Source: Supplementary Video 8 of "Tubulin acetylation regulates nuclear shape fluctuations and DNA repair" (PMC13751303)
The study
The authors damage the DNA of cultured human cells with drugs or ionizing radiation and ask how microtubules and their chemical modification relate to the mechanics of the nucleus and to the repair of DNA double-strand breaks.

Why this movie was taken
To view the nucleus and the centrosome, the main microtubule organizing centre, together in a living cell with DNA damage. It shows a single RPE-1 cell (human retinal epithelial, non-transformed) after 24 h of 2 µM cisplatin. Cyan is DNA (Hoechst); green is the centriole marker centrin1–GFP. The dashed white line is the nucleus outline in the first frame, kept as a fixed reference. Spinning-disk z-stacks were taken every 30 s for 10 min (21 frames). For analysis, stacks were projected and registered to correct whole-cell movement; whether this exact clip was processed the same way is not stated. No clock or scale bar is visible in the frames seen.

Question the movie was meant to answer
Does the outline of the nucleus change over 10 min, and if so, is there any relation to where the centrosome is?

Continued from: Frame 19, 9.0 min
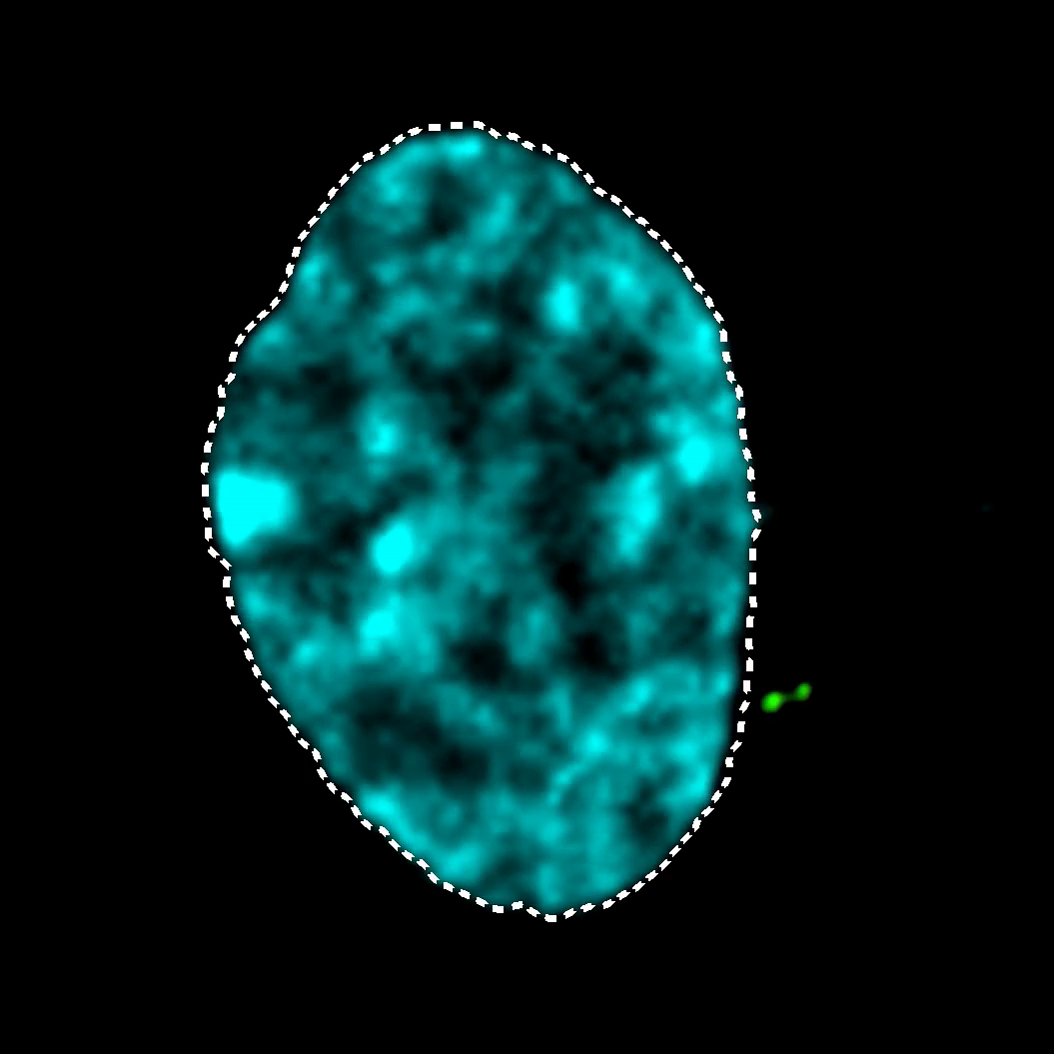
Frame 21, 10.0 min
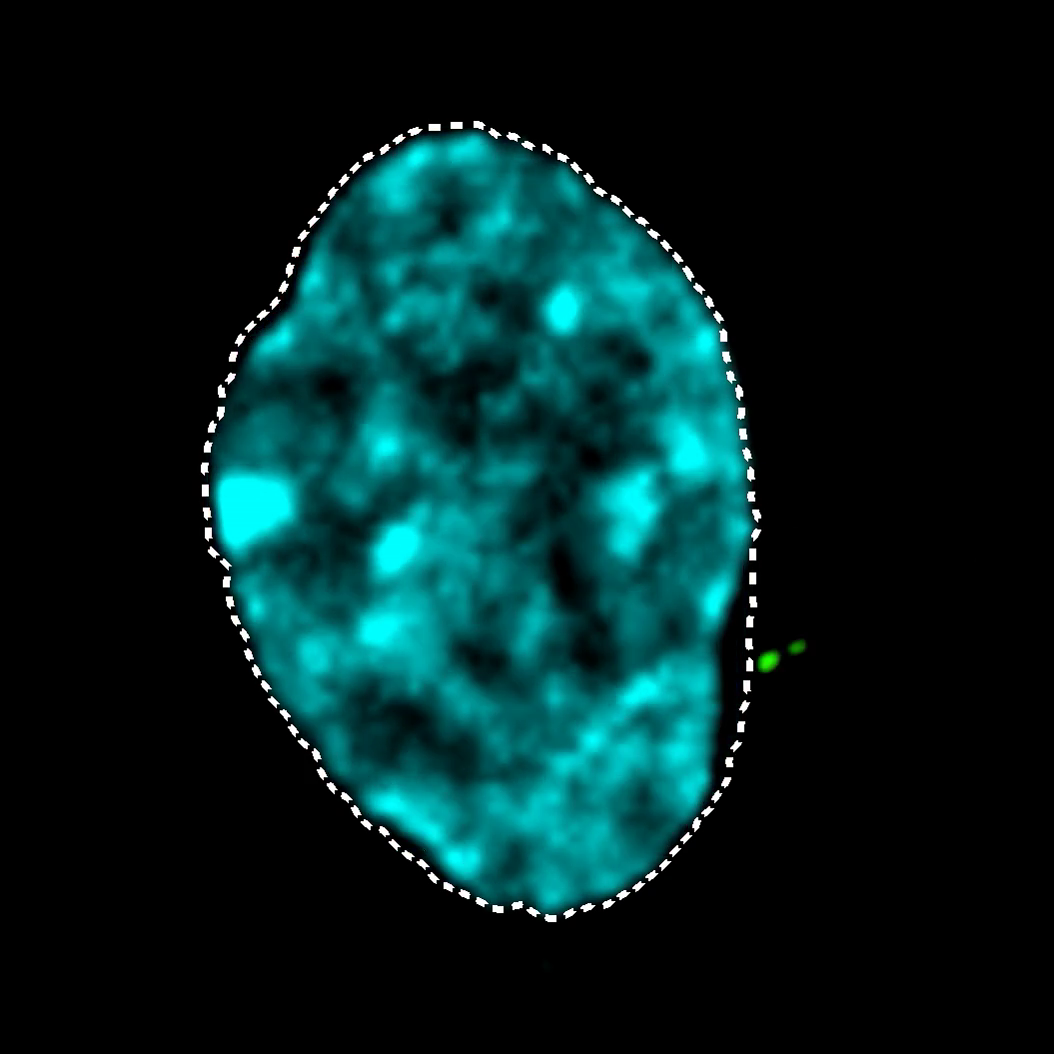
The nucleus now yields clearly on the flank facing the centrosome. At 9.5 min the flattening deepens to about 3% of the nuclear width and lengthens but stays nearly straight; in the last 30 s it buckles into a true concavity about 5% of the width deep. The Hoechst-stained edge stays sharp, and the chromatin beneath moves inward with it, less and less with depth. That makes simple loss of peripheral chromatin density less likely and inward bending of the lamina-backed envelope more likely.

The rest of the nucleus is not quite still. The old concavity deepens slightly, and the opposite flank near the near nuclear end draws in a little. Projected area falls by just under 2% in this minute, a little over half of it at the dent. A modest general retraction may therefore accompany the local dent, but cannot explain its depth.

The centrosome keeps sliding away from the near nuclear end, in a hop as large as the last and then a smaller one, and ends opposite the deepest part of the dent. It stays outside the starting outline. Its gap to the chromatin holds at 9.5 min and widens by about a quarter at 10.0 min, so the centrosome does not itself press in. Microtubules pushing across that gap would fit; dynein pulling the envelope toward the centrosome would not. Actin forces remain possible, and one cell shows association, not cause. The dent also extends over flank the centrosome has already passed, perhaps because its microtubules spread widely or the lamina recovers slowly.

The centrin1–GFP pair briefly tightens and reopens to its 9.0 min spacing, still paired.

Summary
The nucleus of this RPE-1 cell resists deformation through its lamina and chromatin, while the cytoskeleton loads it from outside. In interphase cells generally, centrosomal microtubules contribute to that load by pushing, or by pulling through motors and LINC complexes. From 0 to about 7.5 min, the nucleus nearly keeps its starting outline. Slight insets beside the centrosome, near 3.0 and 7.0 min, at least partly recover, while the large chromatin clumps stay in place. The centrosome moves more freely. It wavers, creeps toward the near nuclear end until about 2.5 min, holds there until 4.0 min, then reverses. By 10.0 min it has travelled about 16% of the nuclear length the other way, mostly in hops, probably under fluctuating, nearly balanced forces.

From about 8.0 min, the flank ahead of and then beside the centrosome flattens as it makes a large hop. With a second, equally large hop the flattening deepens at 9.5 min, and by 10.0 min it is a true concavity, about 5% of the nuclear width deep, with the centrosome opposite its deepest part across a gap. Pushing microtubules would fit, but neither microtubules nor lamina are labelled, so the force is inferred. The two centrin1–GFP signals spread somewhat but stay a pair.

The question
Yes, the outline changes: the nucleus dents inward on the flank facing the centrosome. The shallow flattening at 8.0–9.0 min, its deepening at 9.5 min and the concavity at 10.0 min show it, against a nearly unchanged outline at 6.0 min. The deformation is mainly local. About half of the projected area lost by 10.0 min is at the dent; the old concavity and other stretches retreat slightly too.

The movie therefore answers the first part clearly and the second partly. Position and timing support a relation: the deepest point ends opposite the centrosome. Against a simple one, the centrosome sat close to the envelope for over 7 min without a lasting dent, the deepest stretch had begun to draw in before the centrosome reached it, and the dent also covers flank it had already passed. In another cisplatin-treated nucleus from this study, labelled with H2B–GFP, a dent of similar relative depth opened at about 5.5 min, was deepest at 6.5–8.0 min and had largely refilled by 10 min. Such dents can be transient, but this movie ends too soon to show whether its own dent recovers, and the other cell has no centrosome label. Other work also warns against assuming a cause. In prophase HeLa cells, brief inward fluctuations arose far from centrosomes, whereas later deep invaginations came from centrosome pushing (PMC10338514). In mouse fibroblasts nocodazole increased envelope invaginations (PMC12174318). One cell, without microtubule perturbation or an undamaged control, cannot show cause, or that DNA damage was required.

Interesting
1. The nucleus dents without a visible compensating bulge, and its projected area falls by about 2% while total Hoechst signal does not fall. Chromatin is therefore probably retained, and the nucleus may grow taller, lose fluid volume or bulge where the projection hides it. The missing bulge is fairly clear; its explanation is a guess. Measuring volume in the z-stacks with an envelope marker would test it.

2. A compact chromatin clump at the upper rim of the dent, present there from the start, stains more strongly relative to the whole nucleus at 10.0 min than in the earlier frames measured. Bending may compact it, or its depth may have changed. Confidence is low, because this rests on one frame. Imaging tagged histone H2B and lamin together, with 53BP1 to mark breaks, would test compaction and whether damaged sites move with it.

3. The centrin1–GFP signal nearer the nucleus is the brighter one in nearly every frame, and the pair's spacing averages about 40% more over the last 2 min than over the first 5 min. The centrioles may keep a preferred orientation within a flexible tether that stretches as the centrosome hops, although depth could affect both readings. Confidence is moderate for the pattern and low for its meaning. A mother-centriole marker such as CEP164, tracked in 3D with and without nocodazole, would test it.

